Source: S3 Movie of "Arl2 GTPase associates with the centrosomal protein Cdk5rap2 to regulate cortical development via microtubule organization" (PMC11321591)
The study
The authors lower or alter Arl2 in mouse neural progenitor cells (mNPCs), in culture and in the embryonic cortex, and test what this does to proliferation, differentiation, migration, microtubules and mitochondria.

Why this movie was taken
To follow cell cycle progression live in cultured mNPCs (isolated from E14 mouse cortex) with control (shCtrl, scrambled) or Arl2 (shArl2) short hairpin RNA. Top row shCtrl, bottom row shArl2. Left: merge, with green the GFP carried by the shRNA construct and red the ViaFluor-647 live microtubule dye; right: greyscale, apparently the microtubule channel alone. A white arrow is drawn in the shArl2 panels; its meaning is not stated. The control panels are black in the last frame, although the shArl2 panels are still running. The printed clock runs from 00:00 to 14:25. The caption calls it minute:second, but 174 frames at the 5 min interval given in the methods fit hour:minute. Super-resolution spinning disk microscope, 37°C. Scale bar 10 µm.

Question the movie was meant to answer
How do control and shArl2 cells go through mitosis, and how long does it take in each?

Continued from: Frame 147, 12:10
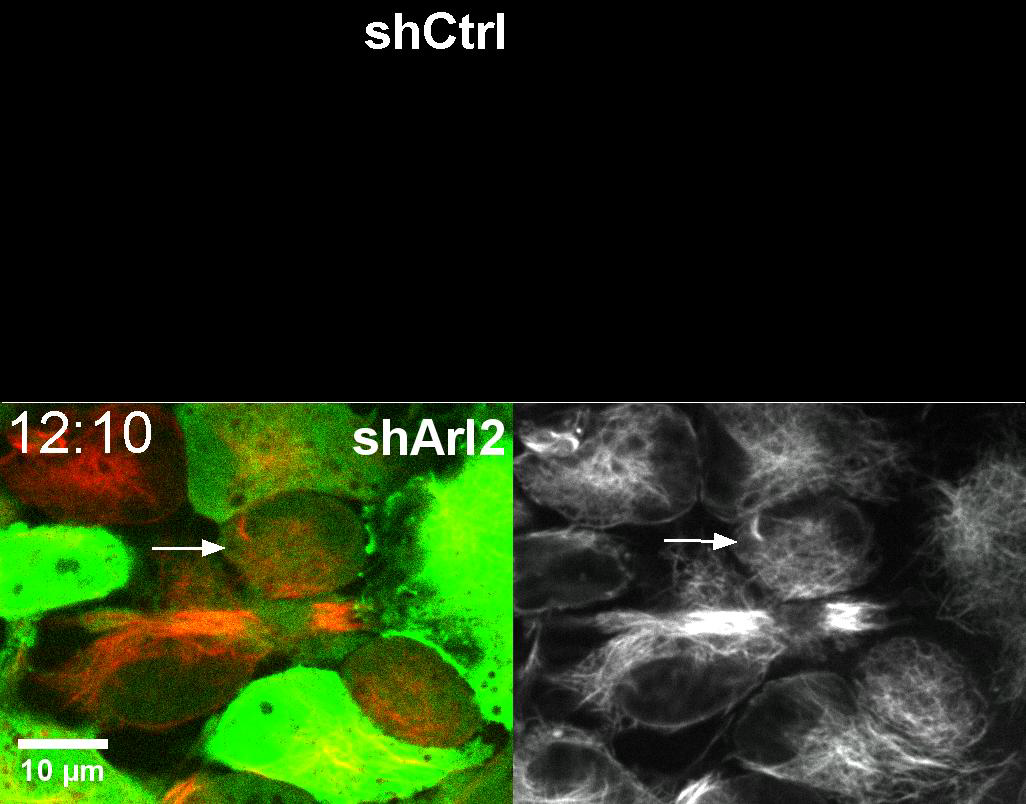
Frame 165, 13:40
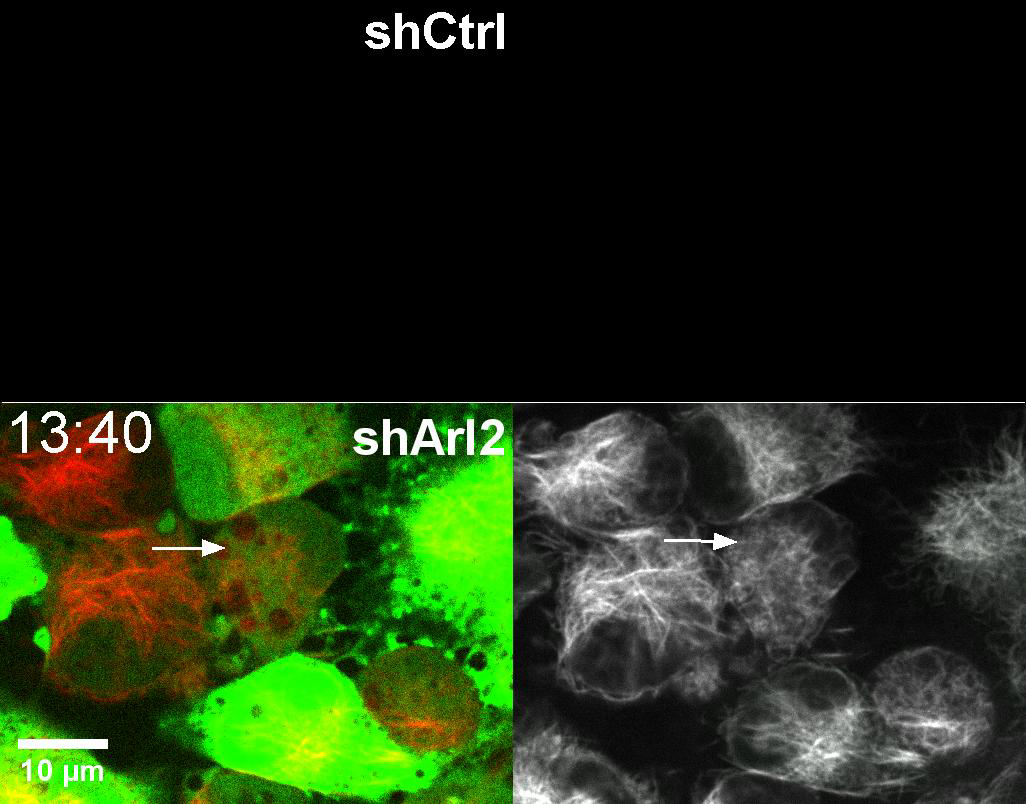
The shArl2 cells respread and rearrange in interphase, still without a timed division. The arrowed, weakly GFP-positive cell extends about 5 µm toward its lower neighbour, losing its short curved bundle by 12:40 but keeping a fine meshwork. A smooth microtubule-poor region at its far side is probably the intact nucleus, which weakens the idea of mitotic arrest further. From about 12:25 it gains round GFP-excluding bodies, probably vacuoles or macropinosomes, perhaps reflecting stress or membrane uptake.

Beside it, the collinear bundles collapse within about 5 to 10 minutes into a compact mass mixed with GFP-containing membrane, which lingers until 13:35 and is gone from the plane by 13:40. A thin process that retracted or broke fits this better than a midbody, since no daughters formed. The adjoining GFP-dim cell rounds out, with microtubules fanning from above its intact nucleus, and grows into space vacated as the strongly GFP-positive cell migrates another 10 µm or so, almost out of view. Released tension could explain this, though it remains a guess.

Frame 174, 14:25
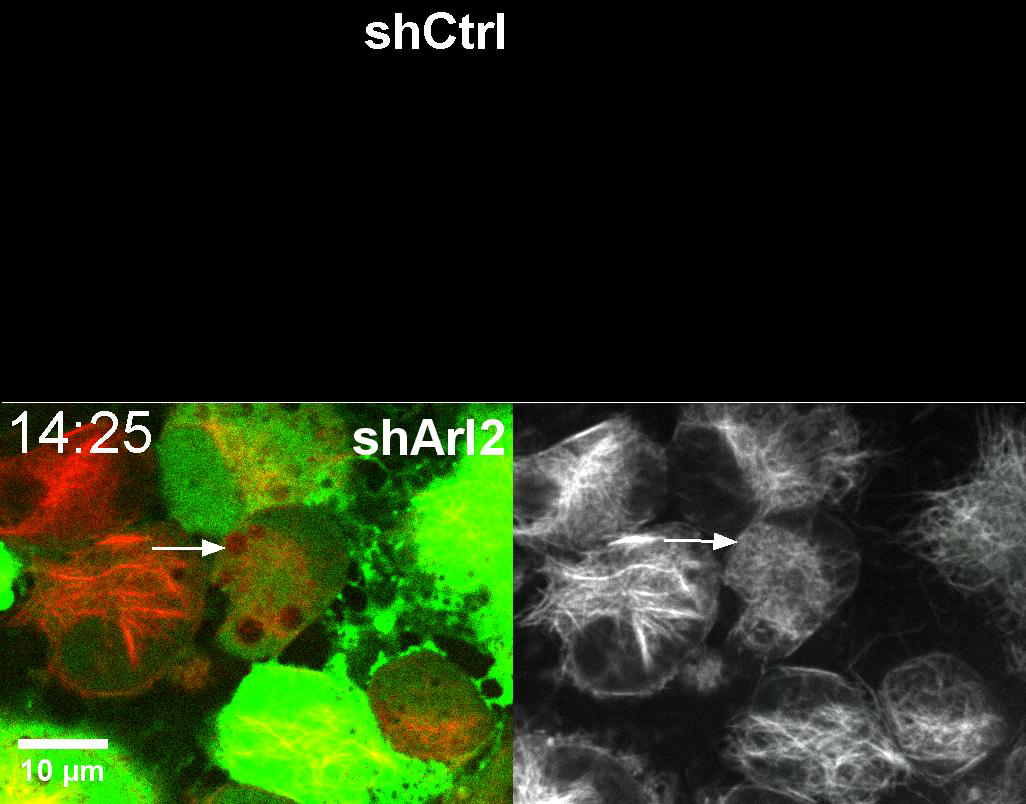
The shArl2 cells end the record in interphase, with no visible spindle, furrow or daughter pair. The arrowed cell keeps its microtubule meshwork beside a smooth, microtubule-poor region, probably an intact nucleus. Its vacuole-like bodies persist, some perhaps merging, and a gap opens along its left-hand neighbour, fitting continued membrane and adhesion remodelling.

That neighbour gathers its fanned microtubules into thick bundles. A loose tuft at 13:50 tightens by 14:10 into a bundle about 6 µm long, reaching over the still-outlined nucleus. The lower round cell also holds a straight bright band across a full meshwork, without separating into two halves. Crosslinking proteins, altered tension or stabilisation by the dye, if it is taxane-based, could cause this; neither looks like a bipolar spindle.

Control mitosis thus took about 25 minutes from collapse of the interphase array to furrowing, while no mitosis of a GFP-positive shArl2 cell can be timed over 14 hours. The arrowed cell failed to divide, but its persistent array and probable nucleus fit a long interphase better than mitotic arrest. With one control division, weak GFP in the arrowed cell and no chromosome marker, this remains inference.

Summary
Neural progenitors rebuild their microtubules each cycle: an interphase array supports shape and migration, and a bipolar spindle replaces it at mitosis. Arl2 is known elsewhere to support tubulin dimer assembly (PMC4574351).

The control progenitor separated its centrosomes and condensed its chromatin by 00:50 to 00:55, lost its interphase array at 01:00 and was round by 01:05. Anaphase and furrowing began by 01:25. By 01:50 its daughters had rebuilt nuclei and shared a midbody. They moved apart, with likely abscission by 02:40, and the record ended after 03:05.

The shArl2 cells kept microtubules and centrosome-like foci, so polymer was not abolished. Strongly GFP-positive cells reshaped or migrated in interphase. The arrowed, weakly GFP-positive cell rounded by about 03:40, shrank until 07:05, respread by 09:40, contracted again by 12:10, then extended and gained vacuole-like bodies. It kept long microtubules throughout and ended with a meshwork beside a probable nucleus. A neighbour without detectable GFP very probably entered mitosis at about 03:20, then left the focal plane. Many cells changed from elongated to rounded, with no completed division seen.

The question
The movie answers partly. One control cell completes mitosis: array collapse to furrowing takes about 25 minutes (01:00 to 01:25), and separation about another hour. No GFP-positive shArl2 cell shows a bipolar spindle, furrow or daughter pair over 14:25, so no duration can be measured. The arrowed cell's long rounding without division is probably the intended point and fits failed cell cycle progression. However, mitotic entry collapsed the interphase array within about ten minutes in the control cell, as known in human cells (PMC5778756), and within about 20 minutes in the GFP-negative neighbour, whereas the arrowed cell never lost its array. In the study's overexpression movie, an Arl2-T30N cell that rounds does lose its array and stays round and dim for about four hours, which looks much more like arrest. The arrowed cell is therefore more probably in a long interphase with unstable adhesion. One control division, unsynchronised cells, a single focal plane, no chromosome marker and uncertain knockdown limit the comparison.

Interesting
1. A strongly GFP-positive shArl2 cell moves its centrosome-like focus ahead of its nucleus, which then follows (07:05 to 12:10). This suggests that nucleokinesis-like movement survives, at least under partial knockdown. I am moderately sure of the sequence and unsure of the mechanism. Centrosome and nuclear markers, with dynein or myosin II inhibition, would test it.

2. The arrowed cell rounds and respreads without dividing, while its microtubules form rings and then a meshwork. The cell entering mitosis beside it appears to lack the hairpin, so the two offer a comparison within one field, though only of one cell each. Loss of adhesion is likelier than mitotic arrest or slippage. I am confident of the shape change and retained array, but not of the cause. H2B and FUCCI reporters, adhesion imaging and an Arl2 rescue would separate these.

3. Many cells in the shArl2 field round up late, and some gain thick bundles or vacuole-like bodies (14:25). This could reflect Arl2 loss, stress or dye stabilisation, if the dye is taxane-based. I am confident of the trend but not the cause, since control imaging stopped early. Equally long control imaging, dye-free or with labelled tubulin, would test this.

